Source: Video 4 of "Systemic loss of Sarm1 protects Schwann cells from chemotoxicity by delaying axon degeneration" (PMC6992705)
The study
The authors use an ultraviolet laser to sever sensory axons of the lateral line in living, anaesthetised zebrafish larvae, and film the axons and their associated glia (Schwann cells) in wild-type fish and in fish mutant for the gene Sarm1.

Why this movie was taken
It is part of the description of how Schwann cells and axons interact after axons are cut. The text cites it for wild-type larvae; the file itself carries no genotype label. Transgenic line Tg[gSAGFF202A; UAS-GFP; SILL:mCherry]: Schwann cells are green (GFP), lateralis afferent neurons and their axons are red (mCherry). Single panel, spinning-disc confocal imaging. The methods give 10 or 15 min between stacks in general; the interval for this movie, the time since the cut, the position of the cut and which side is proximal are not stated. There is no printed clock. A scale bar is drawn but its length is not given for the movie.

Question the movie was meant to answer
What do the Schwann cells and the axons do over time after the axons are severed?

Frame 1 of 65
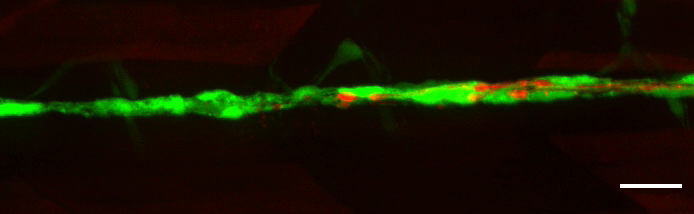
This is a stretch of the posterior lateral line nerve. Sensory neurons, whose cell bodies sit in a ganglion behind the ear, send axons along the flank to hair cells in the neuromasts, and Schwann cells ensheath, partly myelinate and support them. Cutting an axon separates its distal part from the soma. In other work, Sarm1 then drives NAD⁺ loss and fragmentation, while the proximal stump survives and can regrow. The movie asks how Schwann cells respond to losing their axons and whether they maintain a path for regrowth.

The nerve is already injured and is probably all distal to the cut. GFP-labelled Schwann cells form an almost unbroken cord, whereas in this larva type the laser usually also destroys Schwann cells locally and leaves a glial gap (PMC4457030), so the cut itself probably lies outside this view. The muscle-segment chevrons point toward the axon-poor stretch, and their tips normally point headward. The headward part would then be closest to the cut: its Schwann cells hold only mCherry specks. Farther tailward come swollen mCherry masses, then thin, still continuous axons. This reads as severed axons that have already fallen apart near the cut and not yet farther away, although one frame cannot exclude a proximal stump or bleaching near the cut. The Schwann cells have clearly outlasted the axons, and their uneven, lumpy outlines may reflect a response to denervation.

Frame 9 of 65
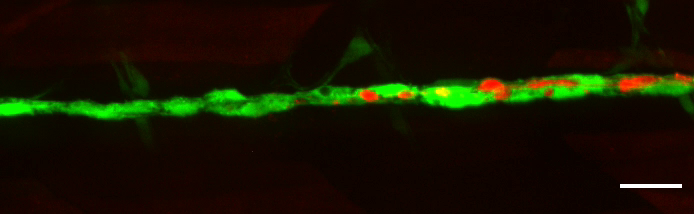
The severed axons are breaking up in order, from the headward side toward the tail. At first an mCherry strand still ran over the bright Schwann cell and linked the headward masses to the axons beyond. By frames 3–4 that link had pinched into separate rounded bodies, while the strands farther tailward stay traceable through frame 9. On those strands a rounded swelling appears abruptly around frame 4, with faint strands still running past it, and over the following frames it joins neighbouring material into a thick, elongated mass.

An intact phase followed by swelling and fragmentation fits Wallerian degeneration, in which Sarm1-driven NAD⁺ loss leads to calcium entry and cytoskeletal breakdown. The movie shows only the structural collapse. The headward-to-tailward order suggests that failure spreads away from the cut or begins earlier near it; in zebrafish trigeminal axons, by contrast, fragmentation has been described as nearly simultaneous along the axon (PMC7957880).

The Schwann cells stay in an almost continuous cord while the axons fail. One mCherry mass overlaps bright Schwann cell GFP and may be being engulfed, though overlap in depth could look the same.

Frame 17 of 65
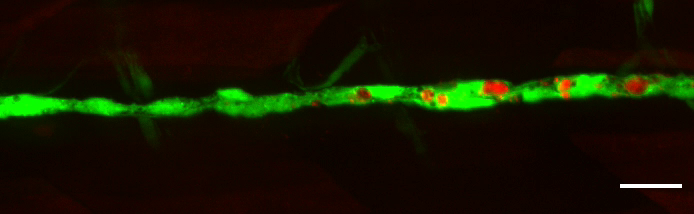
The severed axons have passed from fragmenting to being packed into debris, and Schwann cells are probably starting to clear it. The last continuous strands break at frames 13–15, and the elongated mCherry masses shorten and split into rounded bodies and smaller specks. Several bodies now sit in pockets that exclude Schwann cell GFP, with bright GFP around them, and small dark, vacuole-like spaces have appeared nearby. This strengthens the engulfment reading, and phagocytosis of axon debris by Schwann cells has been reported in this nerve (PMC4457030), but these images cannot prove that the debris is enclosed. One body near the axon-poor stretch loses much of its mCherry within one frame, between 15 and 16, and stays in place as a dim, speckled ghost while its neighbours remain bright. That speaks against a focus shift or bleaching and fits sudden leakage better than gradual digestion.

The Schwann cells in the axon-poor stretch are also remodelling: cell bodies become shorter and thicker, with narrow necks between them, yet the cord stays connected. A faint GFP process beside one of them lengthens, though its cell of origin is unclear. No axon regrowth is visible.

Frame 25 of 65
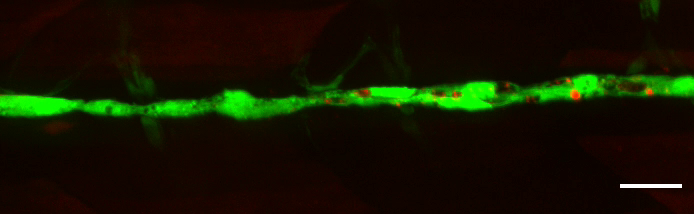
The axon debris is losing its mCherry much faster than its physical bulk; total mCherry along the nerve falls to roughly a fifth of its frame-9 level. The largest mass goes dark within one frame, between 17 and 18, yet its GFP-excluding pocket remains, rimmed by thin Schwann cell processes and holding only specks. Two neighbouring bodies near the axon-poor stretch break into specks by frame 20, and the mass at the far end fades over several frames, also leaving a pocket. Because mCherry generally resists acid and proteolysis, an abrupt loss more likely means that a swollen fragment's membrane burst and released its soluble contents than that it was digested. The remaining pocket may hold unlabelled debris, myelin or fluid.

Some debris is also carried along the nerve. One compact round body stays bright and in place, but a smaller one leaves its side at frames 18–19 and travels tailward past the fading pocket, more than one scale bar by frame 25. A neighbour that stays put rules out tissue drift, so a motile Schwann cell or an unlabelled macrophage probably carries it.

In the axon-poor stretch, a vacuole-like space appears in one Schwann cell and another cell thickens into a rounded bulge. The cord remains connected. At frames 24–25 faint mCherry starts to show at the headward edge, possibly the first returning axons.

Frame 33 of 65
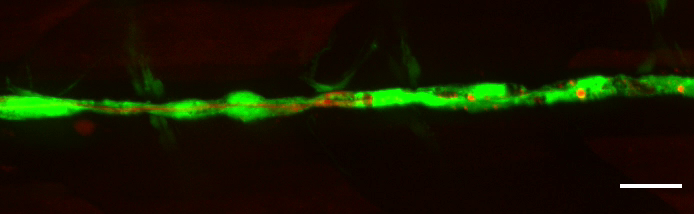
Regrowing axons have now entered the denervated stretch and are following the Schwann cell cord. The mCherry at the headward end becomes unmistakable at frame 26, then a broad front, probably one or more growth cones, advances tailward at about 0.7 scale bar per frame on average. A thin, continuous shaft remains behind it, which fits elongation rather than drifting debris. This confirms that the headward side is proximal.

The front passes through the narrow necks and along the bulging Schwann cell without leaving the cord. The surviving glia probably provide adhesive guidance: regenerating lateral line axons stray when Schwann cells are missing (PMC4214607, PMC4457030). Shared basal lamina or other tissue could contribute. By frame 33 the front has reached the first debris-containing pocket.

Clearance is therefore incomplete when regrowth arrives: compact bodies and GFP-poor pockets persist farther tailward. The small travelling body keeps moving tailward, with one brief backward step around frame 28, and is close to the end of the imaged nerve at frame 33; such stop-and-go movement fits active carriage by a cell. Schwann cells there keep remodelling, with two bright cell bodies coming into apparent contact. Whether debris will slow the axons is not yet visible.

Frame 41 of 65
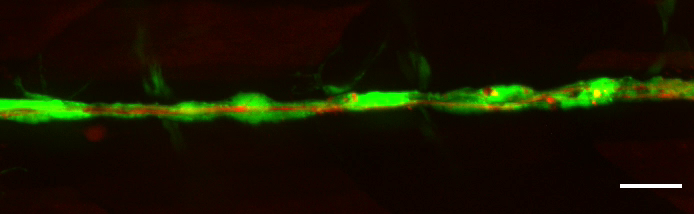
The regenerating axons have crossed the debris-filled stretch without visibly stalling. After one shorter step between frames 33 and 34, at the first debris pocket, the broad mCherry front keeps about 0.7 scale bar per frame, the same mean pace as in the debris-poor stretch, and reaches the end of the imaged nerve by frame 41, leaving a continuous shaft behind. It passes alongside the compact bodies and pockets. Earlier work on this nerve linked faster growth to cleared debris (PMC4457030); here, partial clearance seems to be enough, perhaps because the remaining debris is already sequestered away from the growth surface.

The Schwann cells rearrange as the axons arrive. Two bright cells had come to abut, but at frames 35–38, as the front passes, the tailward one thins and dims, leaving the other as a compact block with a narrow, GFP-poor neck beyond it that the axon spans. Their contact was therefore temporary, or the second cell spread too thin to stay bright. Just beyond, a large GFP-poor space shrinks by frame 40. Axon contact may trigger this, but similar remodelling preceded regrowth. Two debris bodies come to overlap GFP more strongly, which fits closer Schwann cell wrapping or fading mCherry but does not prove digestion.

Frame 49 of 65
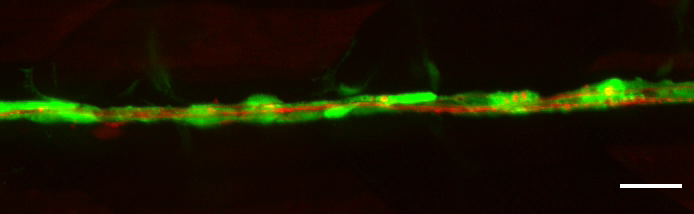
A second wave of regrowth is probably following the first axons through the nerve. A thick mCherry swelling, just past the bulging Schwann cell at frame 42, runs beneath the compact block at frame 45, lies beyond the narrow neck by frame 46 and enters the debris-filled stretch by frame 47. It advances about 0.8 scale bar per frame on average, close to the first front's pace. The mCherry path behind it is thicker, with parallel strands in places. This fits later growth cones following pioneers, as described for regenerating lateral line and motor axons (PMC4214607, PMC6008306), although a swelling travelling along an existing axon could look similar. Short mCherry protrusions also appear briefly along the ventral and dorsal edges of the headward nerve (frames 45–49), so some growing tips probe the rim of the cord.

The Schwann cells yield and reshape around the axons. The compact block thins into a slender rod while its tailward end stays at the neck, and the GFP under its headward end separates by frames 47–48 as a small bright lobe below the nerve. This could be one cell splitting or a second cell sliding out from behind. A low-GFP lobe beneath the axons shrinks as the swelling arrives.

Debris persists as rounded bodies now more fully surrounded by GFP, while the dark pocket beside one closes by frames 44–45. This favours Schwann cell engulfment, but digestion remains unproven.

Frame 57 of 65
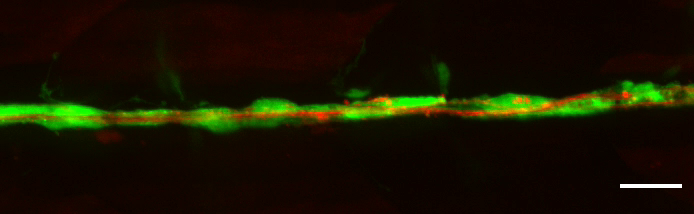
More mCherry swellings follow the earlier fronts, so regrowth is probably continuing as successive growth cones along the established path, but not all of them advance. One mass lies beside the rod-shaped Schwann cell at frames 52–53, just beyond it by frame 54 and in the debris-filled stretch by frame 56, advancing at roughly 0.8–0.9 scale bar per frame. Behind it, another swelling just headward of the rod stays almost in place from frame 54, and by frames 56–57 a faint mCherry fan spreads from its ventral side, which could be the first sideways sprouting. Cargo moving along existing axons remains possible for the mobile masses.

Schwann cells stay mobile alongside the axons. The small lobe below the nerve moves headward until about frame 53, then reverses and slides under the headward end of the rod by frame 57. The debris-associated cell elongates into a spindle, perhaps realigning with its new axons.

Debris still outlasts regrowth, with several compact bodies persisting within Schwann cell GFP. Farther tailward, a round body shrinks but remains bright, and a large vacuole-like space opens in the cord beyond it around frame 55. At frame 57, a GFP-poor gap opens beside the body and mCherry predominates there. This could be debris losing its Schwann cell covering, which would weaken stable engulfment, or the arriving axon front overlapping it.

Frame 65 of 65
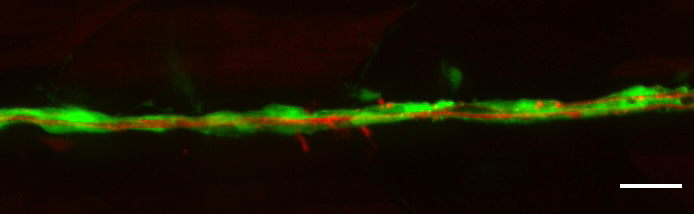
Some axons are now growing out of the nerve, so the Schwann cell cord guides regrowth without strictly confining it. Thin mCherry processes project ventrally from frames 58–59, just headward of the rod-shaped Schwann cell; about three are visible at frame 64, reaching into tissue with no visible GFP, and fainter mCherry also appears on the dorsal side by frames 62–65. They arise near the swelling that barely advances, so stalled growth cones may be sprouting or branching sideways. Another possibility is programmed exit toward a target: in other work, a follower axon left this nerve ventrolaterally about 6 h after the pioneers to reinnervate a neuromast (PMC12848573). No neuromast is visible here, and exits on both sides fit exploration better. Whether they persist or retract is unknown.

Farther tailward, another swelling passes the round debris body between frames 57 and 60, and two continuous axon strands remain. GFP closes the gap there by frame 58, so the gap lasted one frame and was probably transient Schwann cell rearrangement rather than lasting loss of debris covering. The large vacuole-like space beyond persists, and a small one appears beside the body at frame 65, consistent with continued debris processing but not proof of it.

The Schwann cell cord stays as uneven in width as before, but very bright, compact cell bodies have become fewer as GFP spreads more evenly alongside the axons or simply fades. Compact debris still persists at the end, so substantial regrowth has preceded complete clearance.

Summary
Lateral line sensory axons run along the flank in a cord of Schwann cells that supports them. After the cut, distal axons lose their soma and self-destruct, while proximal stumps can regrow. Early on, the Schwann cells formed a nearly continuous cord, but its headward stretch, probably nearest the cut, was almost axon-free. Tailward, thin severed axons were still continuous at frame 1; they broke up from the headward side by frames 3–4 and farther tailward by frames 13–15, and were rounded debris by frame 17, as in Wallerian degeneration. Schwann cells surrounded this debris, shortened and thickened, and developed vacuole-like spaces. mCherry fell to about a fifth by frame 25, some of it within single frames, probably by leakage from bursting fragments, and one small debris body was carried tailward (frames 19–33). Regrowing axons entered from the headward side at about frames 25–26 and left the imaged tailward end by frame 41, at about 0.7 scale bar per frame. Further swellings, probably later growth cones, followed, and the axon path thickened. Some Schwann cells slimmed or elongated alongside, a few axon processes left the nerve from frames 58–59, and compact debris persisted to frame 65. At 10–15 min per frame, if the general methods apply, the movie spans about 11–16 h.

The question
The movie answers this partly. It clearly shows that severed axons fragment (frames 1–17), that Schwann cells outlast them as a connected, remodelling cord, and that new axons regrow along that cord (frames 25–41) before debris is fully gone, at the same mean pace with and without large debris. From frame 42 to 65 Schwann cells keep reshaping around the new axons. Debris held in GFP-rimmed pockets (frames 17–25) or surrounded by GFP (frame 49) suggests Schwann cell engulfment, which other work on this nerve reports (PMC4457030), but overlap in these images does not prove uptake or digestion. Guidance by Schwann cells is inferred from the axons' path; in other work, lateral line axons stray without these cells (PMC4214607, PMC4457030). The cut itself, its timing, the genotype and an uncut control are absent, so the movie cannot give degeneration latency or Sarm1's role.

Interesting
1. Axon bodies lose mCherry abruptly while their pockets remain (frames 15–16 and 17–18). Fragment membranes may rupture inside Schwann cell pockets before digestion. Loss is clear, mechanism moderately likely; neighbours stay bright, so focus shift or bleaching is unlikely. Test with faster volumetric imaging, a membrane-tagged axon marker, and phagosome and acidity reporters in Schwann cells.

2. One small debris body travels tailward, more than a scale bar relative to a stationary neighbour (frames 19–33). A motile Schwann cell or an unlabelled macrophage may carry it. Movement is clear, carrier unknown. Test with a macrophage marker and single-cell Schwann labelling.

3. Swellings follow the first front at similar speed (frames 42–60), though one stalls from frame 54. Later axons may use pioneers as a track, as in other zebrafish nerves (PMC6008306), or cargo may be moving within existing axons. I favour followers, with moderate confidence. Test by labelling single neurons in different colours, and by ablating the pioneer.

4. Thin mCherry processes leave the nerve, mainly ventrally, near the stalled swelling (frames 58–65), entering tissue without visible GFP. Stalled growth cones may branch where local guidance is weak, or followers may be exiting toward a neuromast (PMC12848573). The exit is clear, the cause a guess. Test with longer imaging, a basal lamina and a hair cell marker, and local Schwann cell ablation to see whether exits increase.

